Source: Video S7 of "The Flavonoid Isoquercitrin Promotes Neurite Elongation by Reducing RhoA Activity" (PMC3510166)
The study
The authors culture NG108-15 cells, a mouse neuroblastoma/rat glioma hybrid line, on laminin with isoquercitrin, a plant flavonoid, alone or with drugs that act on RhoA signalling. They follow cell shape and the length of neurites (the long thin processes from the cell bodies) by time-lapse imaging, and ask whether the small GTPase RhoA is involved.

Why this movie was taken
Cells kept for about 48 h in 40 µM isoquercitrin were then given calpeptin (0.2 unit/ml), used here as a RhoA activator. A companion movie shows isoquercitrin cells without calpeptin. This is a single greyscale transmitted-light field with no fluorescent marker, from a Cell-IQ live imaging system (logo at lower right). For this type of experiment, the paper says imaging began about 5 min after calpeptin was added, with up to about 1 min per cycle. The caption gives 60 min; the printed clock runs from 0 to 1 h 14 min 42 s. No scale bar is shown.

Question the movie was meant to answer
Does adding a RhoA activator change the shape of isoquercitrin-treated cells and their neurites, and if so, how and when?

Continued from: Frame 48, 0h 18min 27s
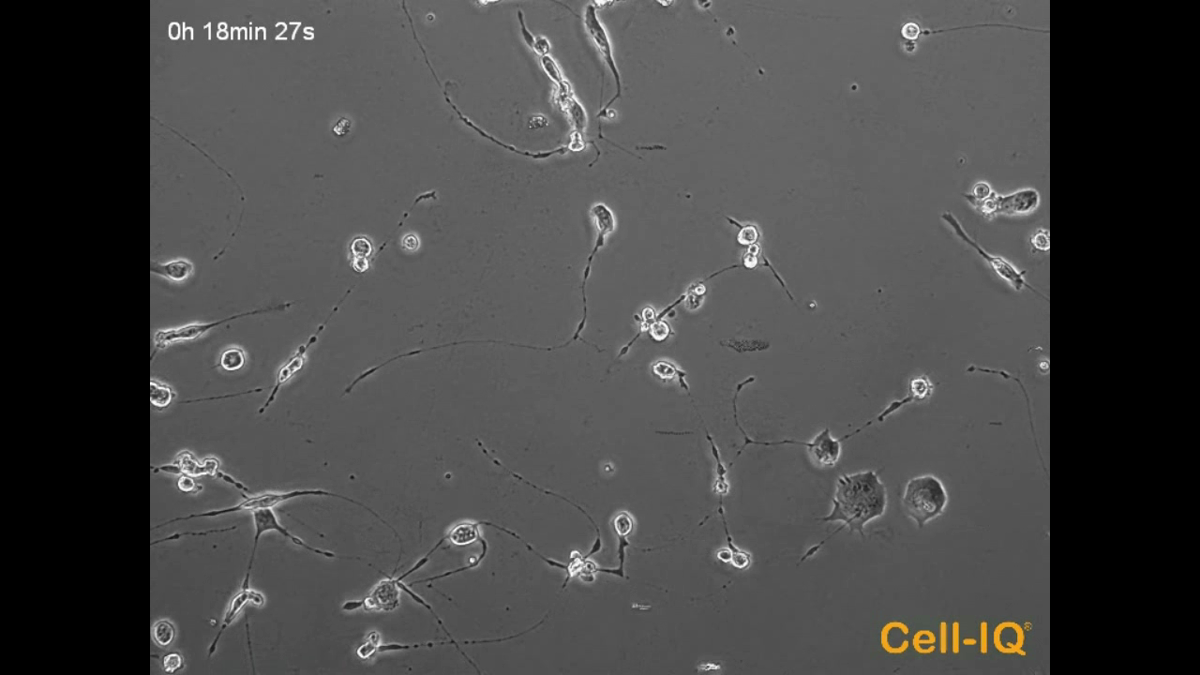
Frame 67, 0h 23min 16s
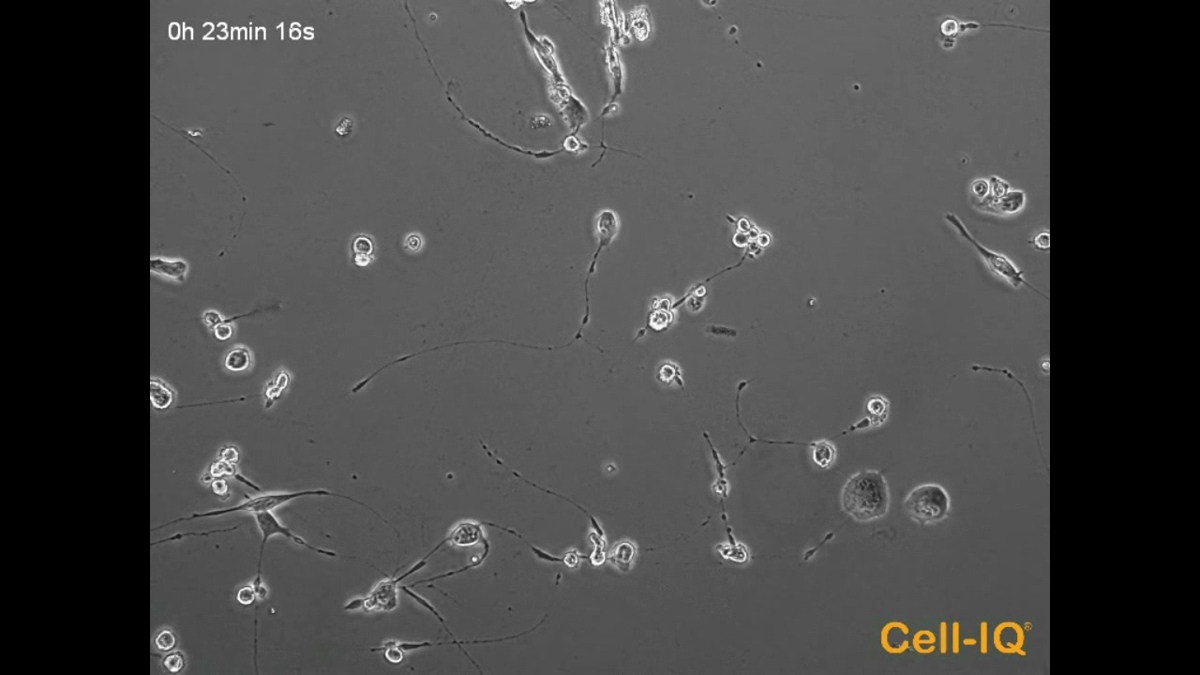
Anchorage is now failing along whole neurites, and stored tension clears them within minutes. The slender left-hand cell still has its long beaded process at 20 min 03 s. By 21 min 40 s the process has collapsed to a short, ragged remnant, and by 23 min 16 s only a compact, two-lobed body remains. This speed suggests elastic recoil and contraction after adhesions release, rather than gradual tip disassembly.

The former multipolar cell keeps its points through 21 min 40 s, then becomes a smooth disc and leaves its lower process stranded, which supports reading those points as retraction fibres. The cell beneath the mid-field group also rounds up, apart from its abandoned beaded neurite. Neighbouring somata become clusters of bright lobes, possibly blebs raised by cortical tension, though toxicity could look similar.

The long bent neurite, hooked branch and lower-left spread pair persist, so resistance still varies. In other cells, calpain inhibition tends to stabilise adhesions, so contractility explains these releases better, but the movie can't prove RhoA's role.

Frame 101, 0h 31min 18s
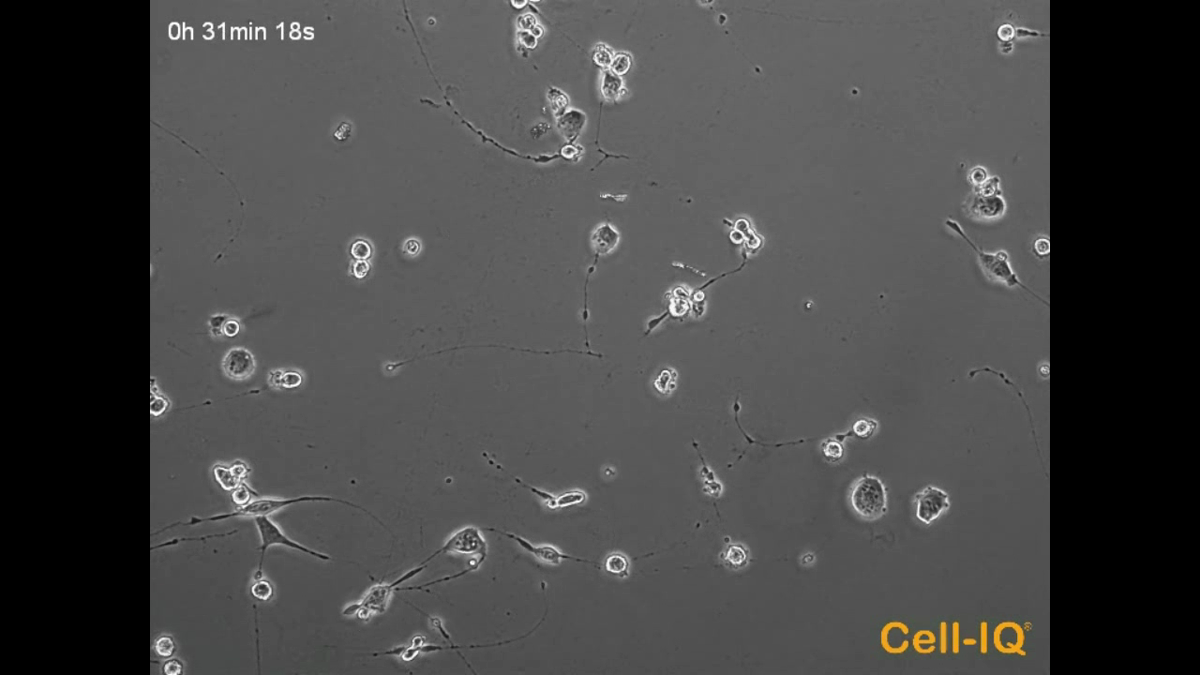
The cells are still contracting, but where a neurite gives way now decides its fate. One bright soma in the lower chain leaves its neighbour between 24 min 52 s and 26 min 28 s, then travels up its own beaded neurite toward a far end that stays put: when the neurite holds and the soma's contacts fail, tension moves the soma. The elongated cells at the top give way over the same minutes, splitting into rounded clumps.

The process abandoned by the former multipolar cell condenses into a small round body, as another severed process does more partially lower down. Contraction therefore doesn't need the soma, probably because local actomyosin persists as adhesions fail.

The long bent neurite and the hooked branch, listed earlier as resistant, both now shorten slowly from their free ends, each tip becoming a small bulb; the hooked arm loses about a third of its length. The spiky cell at the hook's base has become a sphere. The lower-left spread pair still holds.

Two cells already turn the other way. One round cell on the left loses its bright rim and widens into a dark, granular disc, mainly after 28 min, and a small bright cell in the lower chain darkens into a spindle that keeps its thick process. Flattening like this needs new or stronger laminin contacts, so tension is easing in some cells while it rises in others.

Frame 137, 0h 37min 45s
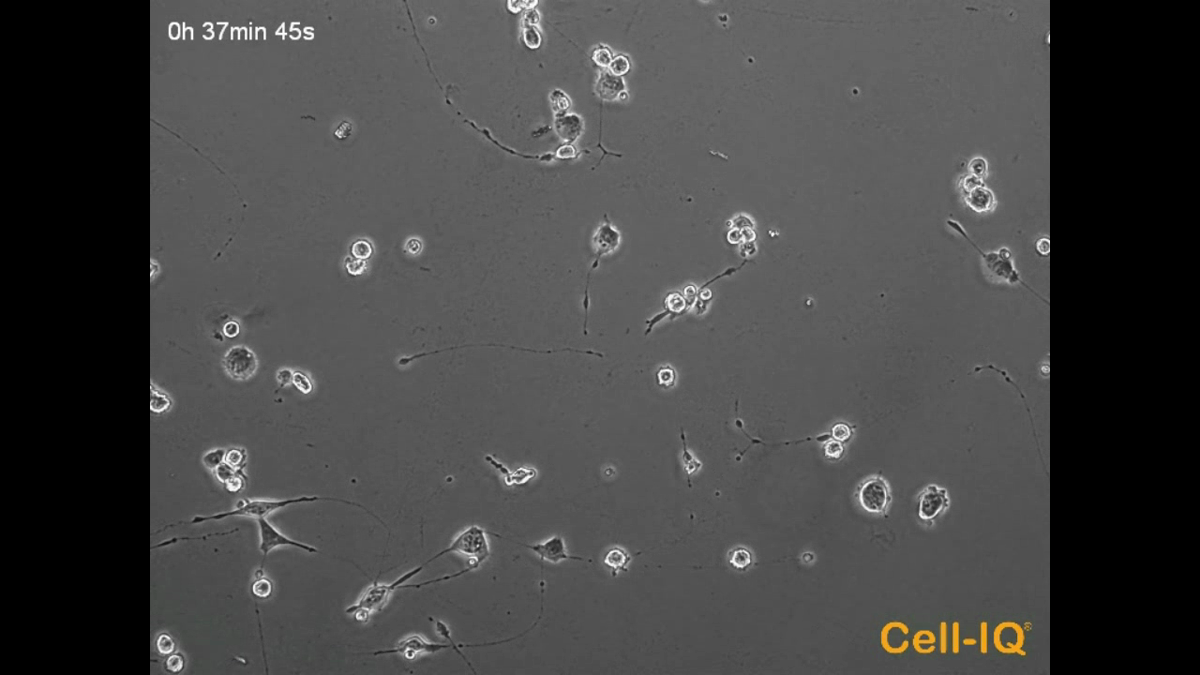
Contraction and flattening now go on together, and more cells flatten. In the lowest chain, a body that was bright and lobed at 34 min 31 s becomes a darker spindle, with one bright lobe left, while its long process stays anchored. The nearby spindle-shaped cell loses its thick process toward its neighbour, yet ends dark and angular. In the left-hand cluster one lobe also darkens and broadens. Local re-adhesion is a plausible cause, though most cells stay round.

Elsewhere tension wins. The soma travelling up its beaded neurite closes steadily on the fixed far end, covering roughly two-thirds of the remaining distance, so the neurite seems to shorten continuously rather than by one sudden release. The long bent neurite parts at its bend between 31 min 18 s and 32 min 55 s, and the horizontal piece, with no visible link to a soma, keeps shortening from its bulb-tipped end. This supports local actomyosin contraction.

The right-hand cell completes its slide along the shared neurite and comes to rest against the rounded spiky cell at the base of the hooked branch. The branch itself keeps retracting: its hooked arm falls to under half its 23 min length, and the arm toward the small cell below breaks and draws back to the branch point. The lower-left pair stays spread, though one arm shortens slightly.

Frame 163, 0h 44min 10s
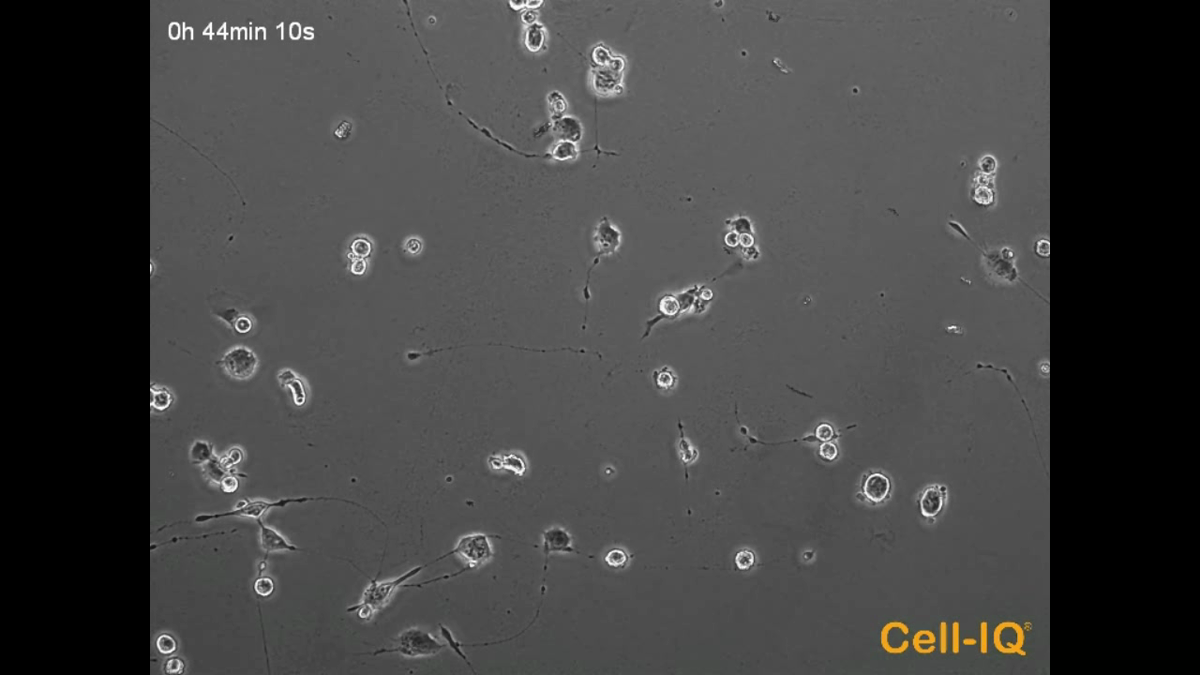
Contraction and re-spreading now run side by side, and more cells flatten, though none visibly rebuilds a long neurite. In the lowest chain, the spindle loses its bright lobe by 40 min 58 s and broadens into a dark, flat body, while its angular neighbour widens. In the left-hand cluster one body spreads into a broad, dark sheet. Between the mid-field group and the cluster above it, a thick neurite bead spreads into a faint fan, as a lamella would. Local actin protrusion and renewed laminin adhesion probably drive this, perhaps as RhoA activity wanes.

Elsewhere tension still wins. The cell that travelled up its neurite has absorbed nearly all of it, and stays bright, bent and ragged rather than spreading where it stopped. The former multipolar cell's disc loses roughly a third of its area by 40 min 58 s, the lower cell of the lower-left pair draws in one arm, and the severed horizontal piece shortens only slightly from its bulb. Both arms of the hooked branch are now reduced to stubs at the branch point. The paired spheres edge along what remains of it, leaving a short trailing process.

Flattening argues against uniform death, but doesn't identify RhoA as the switch.

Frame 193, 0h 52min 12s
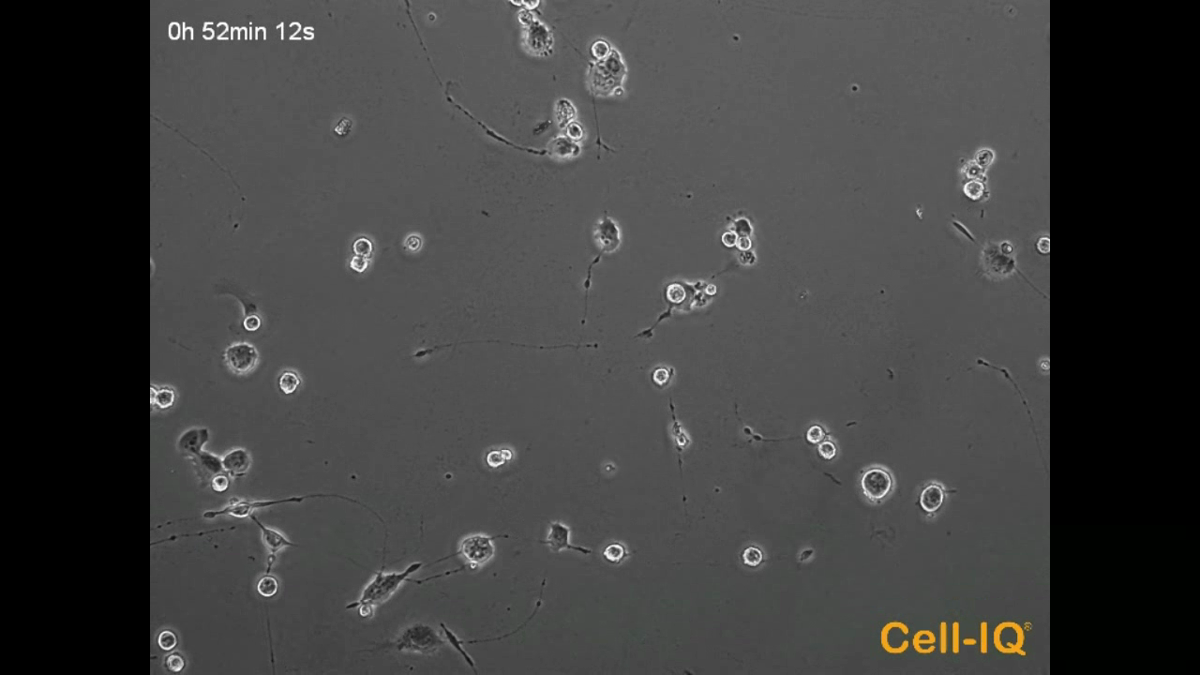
Re-spreading now dominates in many somata, while long neurites are not rebuilt. In the left-hand cluster next to the lower-left pair, bright lobes sink into broad, dark bodies by 47 min 24 s, and the upper clump flattens more gradually into one wide, granular sheet. Nearby, a lobed body resolves into a single sphere, and another keeps changing its ragged outline until 49 min, then settles into two lobes. Such reversible lobes fit blebs being retracted as the cortex re-forms, and probably easing tension lets actin protrusion regain ground.

Old neurites still fail locally. The angular cell in the lowest chain parts from its descending neurite, yet puts a short, thick process toward its round neighbour. The small spindle below the mid-field group also lengthens upward. These are modest extensions; long neurites need time for microtubule assembly. The paired spheres leave their trailing process behind.

The former multipolar cell's disc widens slightly but stays bright, so I no longer read it as still contracting. Waning RhoA activity is plausible but unmeasured.

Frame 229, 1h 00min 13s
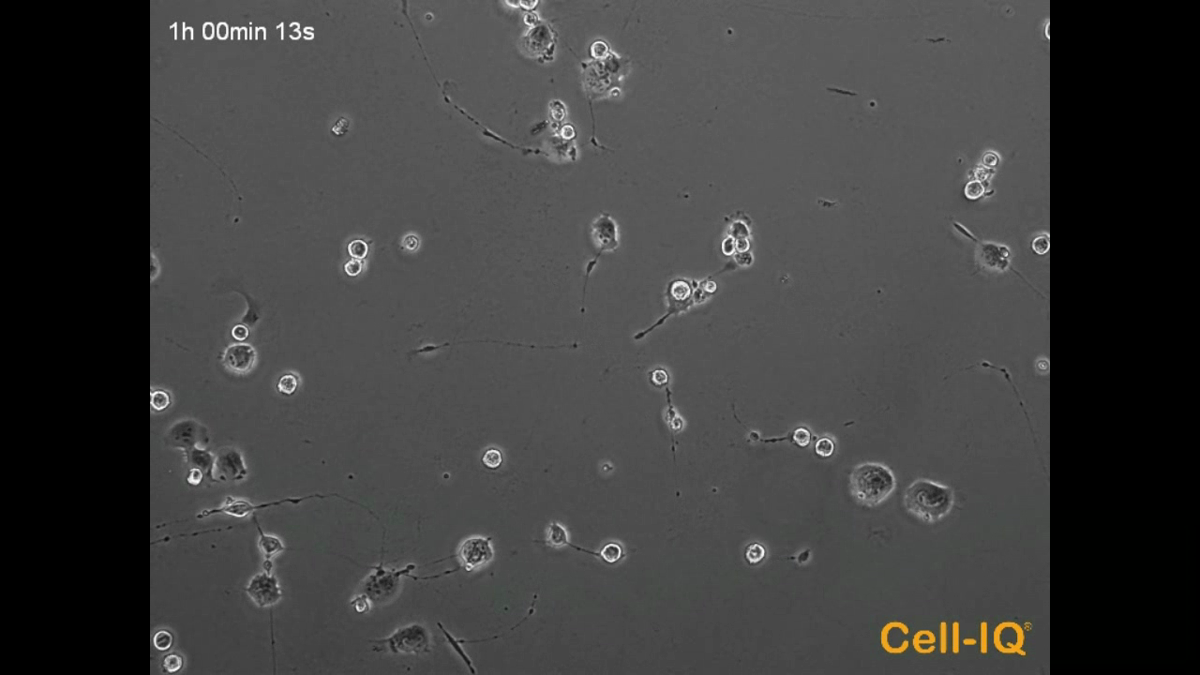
The strongest contractors now recover a flat form, so the rounding was reversible even in cells that had lost all their arms. The former multipolar cell starts to darken by 53 min 48 s. Its neighbour follows by 57 min 01 s, and both end broad and granular with thin margins. The round cell ending the left-hand chain flattens over the same minutes. This spreading probably reflects easing cortical tension, with actin protrusion forming new laminin contacts around the edge; polarised neurite growth would also need organised microtubules.

Neurites still fare worse. In the lowest chain, the long spindle draws in its tail as it widens, while the angular cell compacts and its thick process becomes a thin link to its round neighbour. The severed horizontal piece now shortens from the end opposite its bulb. The small spindle below the mid-field group extends its upper process until it meets the sphere above, by about 57 to 60 min, and its soma shifts up toward that contact. A new contact can therefore be made and then pulled on, though the process stays short.

Recovery fits waning RhoA activity, but adaptation downstream or recovery from disturbance could look the same.

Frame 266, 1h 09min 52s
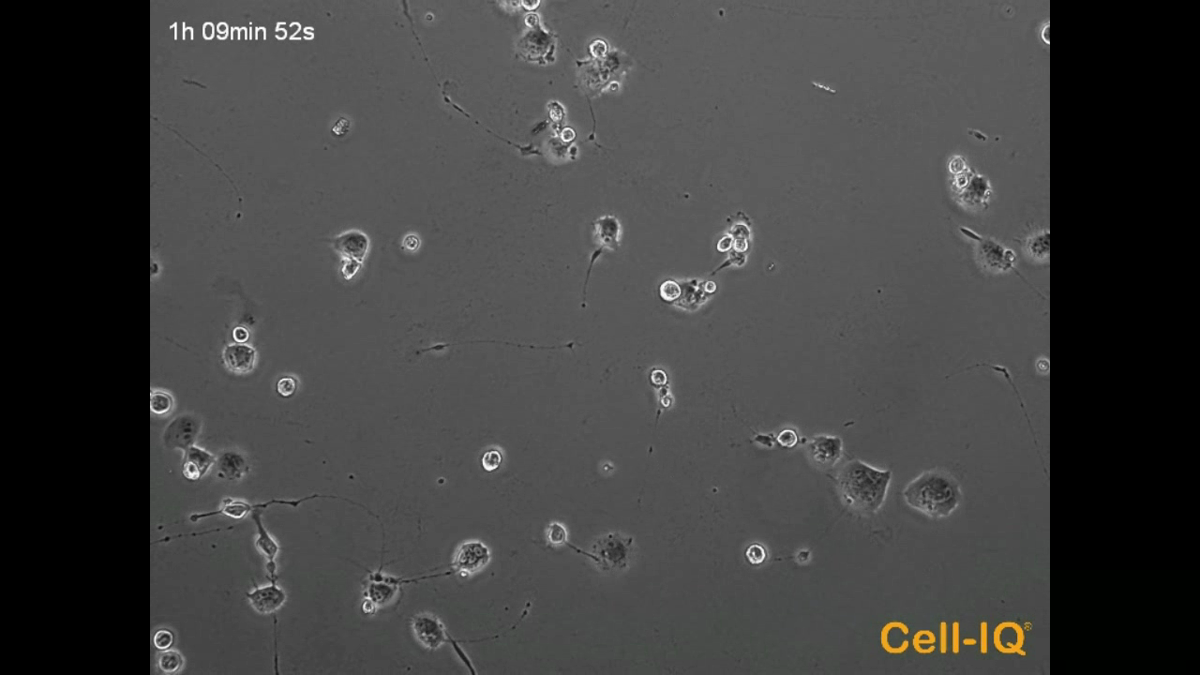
Re-spreading now reaches cells that had stayed round, and one cell regains polarity. The right-hand sphere of the pair beside the hooked branch, the round neighbour of the angular cell and the upper of two spheres on the left all darken and flatten, mostly between 1 h 01 min and 1 h 05 min. A sphere in the upper-right cluster follows by 1 h 08 min. The former multipolar cell goes further: its even disc develops a pointed corner and concave margins by 1 h 08 min, probably because adhesions concentrate at the corners and actomyosin tightens the edges between them. Some contractility may therefore help reshape the cell.

Tension still wins elsewhere. The mid-field group draws its last thick process in to a stub within about 3 min, between 1 h 00 min and 1 h 03 min, and has absorbed it by 1 h 06 min 39 s. The small spindle below is pulled up against the sphere its process had touched, and its neurite on the other side comes apart. In the lowest chain, the spindle abruptly compacts within 96 s, then only partly darkens, so flattening isn't always a lasting recovery. This staggered behaviour suggests each cell sets its own adhesion–contraction balance, although RhoA activity remains unmeasured. No long neurites have regrown.

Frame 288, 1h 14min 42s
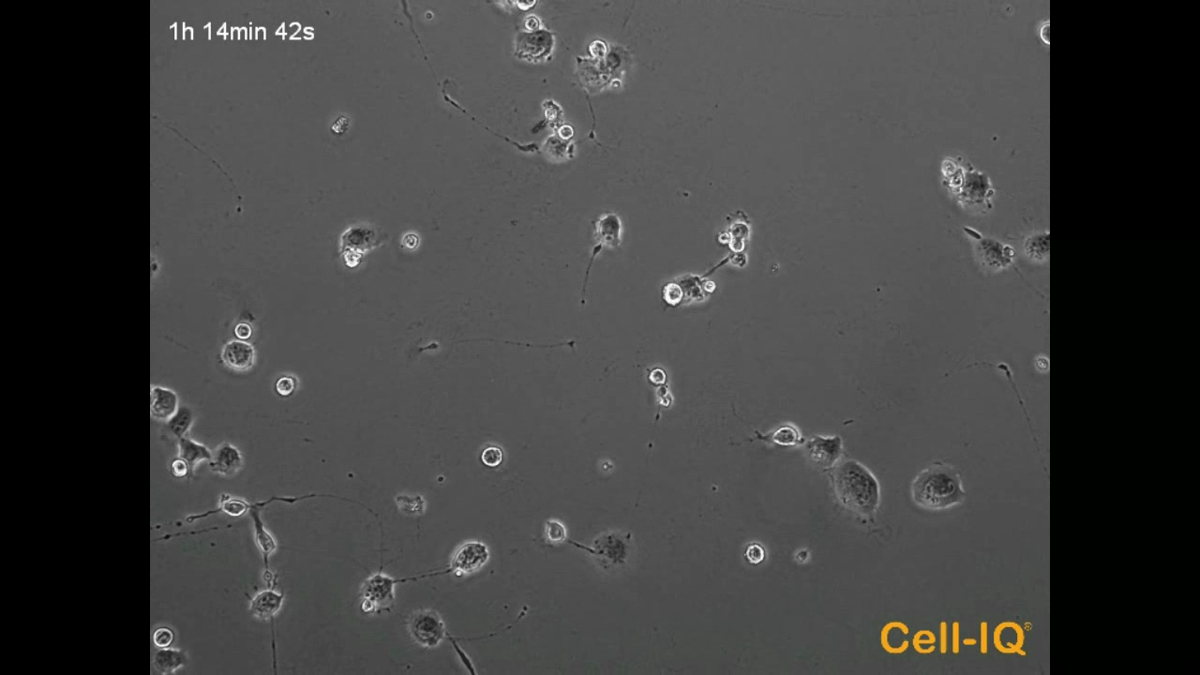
Re-spreading and contraction still coexist as the movie ends, and regained polarity proves fragile. The former multipolar cell keeps its new corner until 1 h 11 min 28 s, then becomes a smooth oval by 1 h 13 min 05 s, so the polarity I reported was transient. Probably the corner adhesion released under remaining cortical tension.

Meanwhile the left-hand sphere beside the hooked branch becomes spindle-shaped, and the bright cell at the left edge flattens into an angular body by 1 h 11 min. Its dark neighbour narrows, so nearby cells again move in opposite directions. The severed horizontal piece draws its left tail into a small bulb, continuing contraction without a visible soma.

Overall, the cells rounded first, then their neurites retracted or broke, then many somata re-spread without long-neurite regrowth. That order fits a RhoA–ROCK contractile pulse that later eased. In the companion field without calpeptin, filmed with a similar pause, the cells keep their spread shapes and most long neurites, so filming and the pause alone are unlikely to be the cause. Calpain inhibition or solvent remains possible; RhoA activity and ROCK-blocked controls would be needed to decide.

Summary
NG108-15 cells keep their long neurites while microtubule support and laminin adhesion withstand actomyosin tension, which active RhoA normally raises through ROCK and myosin II. From 0 to 3 min 12 s the network is extended and still. After a 7 min pause in the recording, probably when calpeptin was added, many somata have compacted by 10 min 28 s while most long neurites remain anchored. Neurites then fail: the mid-field neurite starts to retract before 12 min 04 s, the large multipolar cell pulls in its remaining arms between 16 min 51 s and 18 min 27 s, and a long left-hand process collapses between 20 min 03 s and 23 min 16 s. Other neurites detach, are left stranded, or hold while their soma travels along them. From about 28 to 32 min the first somata flatten again, while neighbours still contract, and this spreads to many cells by 52 to 65 min, including the former multipolar cell. The area of phase-bright, rounded material peaks near 25 min and is about a third lower by 65 min. Some cells stay round or contract again. A few neurites persist to the end, mostly shortened or stranded, and no long neurite regrows by 1 h 14 min 42 s. Probably tension first outgrew adhesion, then eased unevenly.

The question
The movie answers partly. It clearly shows how and when shape changes: spread at 0 min, compacted somata at 10 min 28 s, neurite retraction and breakage by 18 min 27 s, extensive neurite loss with mixed rounding and flattening at 44 min 10 s, and many re-spread somata without long neurites at 1 h 14 min 42 s. The time from drug to response is less sure. Nothing on screen marks the addition; if it fell in the pause between 3 min 12 s and 10 min 28 s, somata compacted within about 7 min and the first frames are a baseline. The companion field without calpeptin has a similar pause, yet keeps its spread cells and most long neurites for over an hour, so filming and the pause alone do not explain the response. The movie cannot show that RhoA is the cause. Calpeptin also inhibits calpain, there is no RhoA readout or ROCK-blocked control, and each condition is a single field. In Neuro2A neuroblastoma cells, a receptor acting through Rho and ROCK causes similar rounding, neurite retraction and brief blebbing (PMC4179426), so the RhoA reading is plausible.

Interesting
1. Neurite pieces with no visible soma keep shortening. The horizontal piece was already drawing in from its free end before it parted at the bend by 32 min 55 s, went on from that end to about 44 min, and later shortened from the other. Local actomyosin may suffice. I am fairly sure of the shortening, less of the mechanism, since degeneration could contribute. Cut neurites by laser, with and without blebbistatin, while imaging myosin and microtubules.

2. Somata re-spread while long neurites do not return, and the former multipolar cell's new corner lasts only minutes. Recovering adhesion may be separable from rebuilding polarity. I am confident of the difference within 75 min, but regrowth may simply need longer. Film for 24 h with tubulin and RhoA sensors, with and without washout.

3. Neighbouring cells respond differently, and from about 25 min one soma travels up its neurite toward a fixed far end, absorbs it, and then stays a bright sphere while cells around it flatten. The weakest adhesion may decide whether soma or neurite moves. Confidence is moderate, because RhoA activity could also vary. Image paxillin with traction forces on patterned laminin.

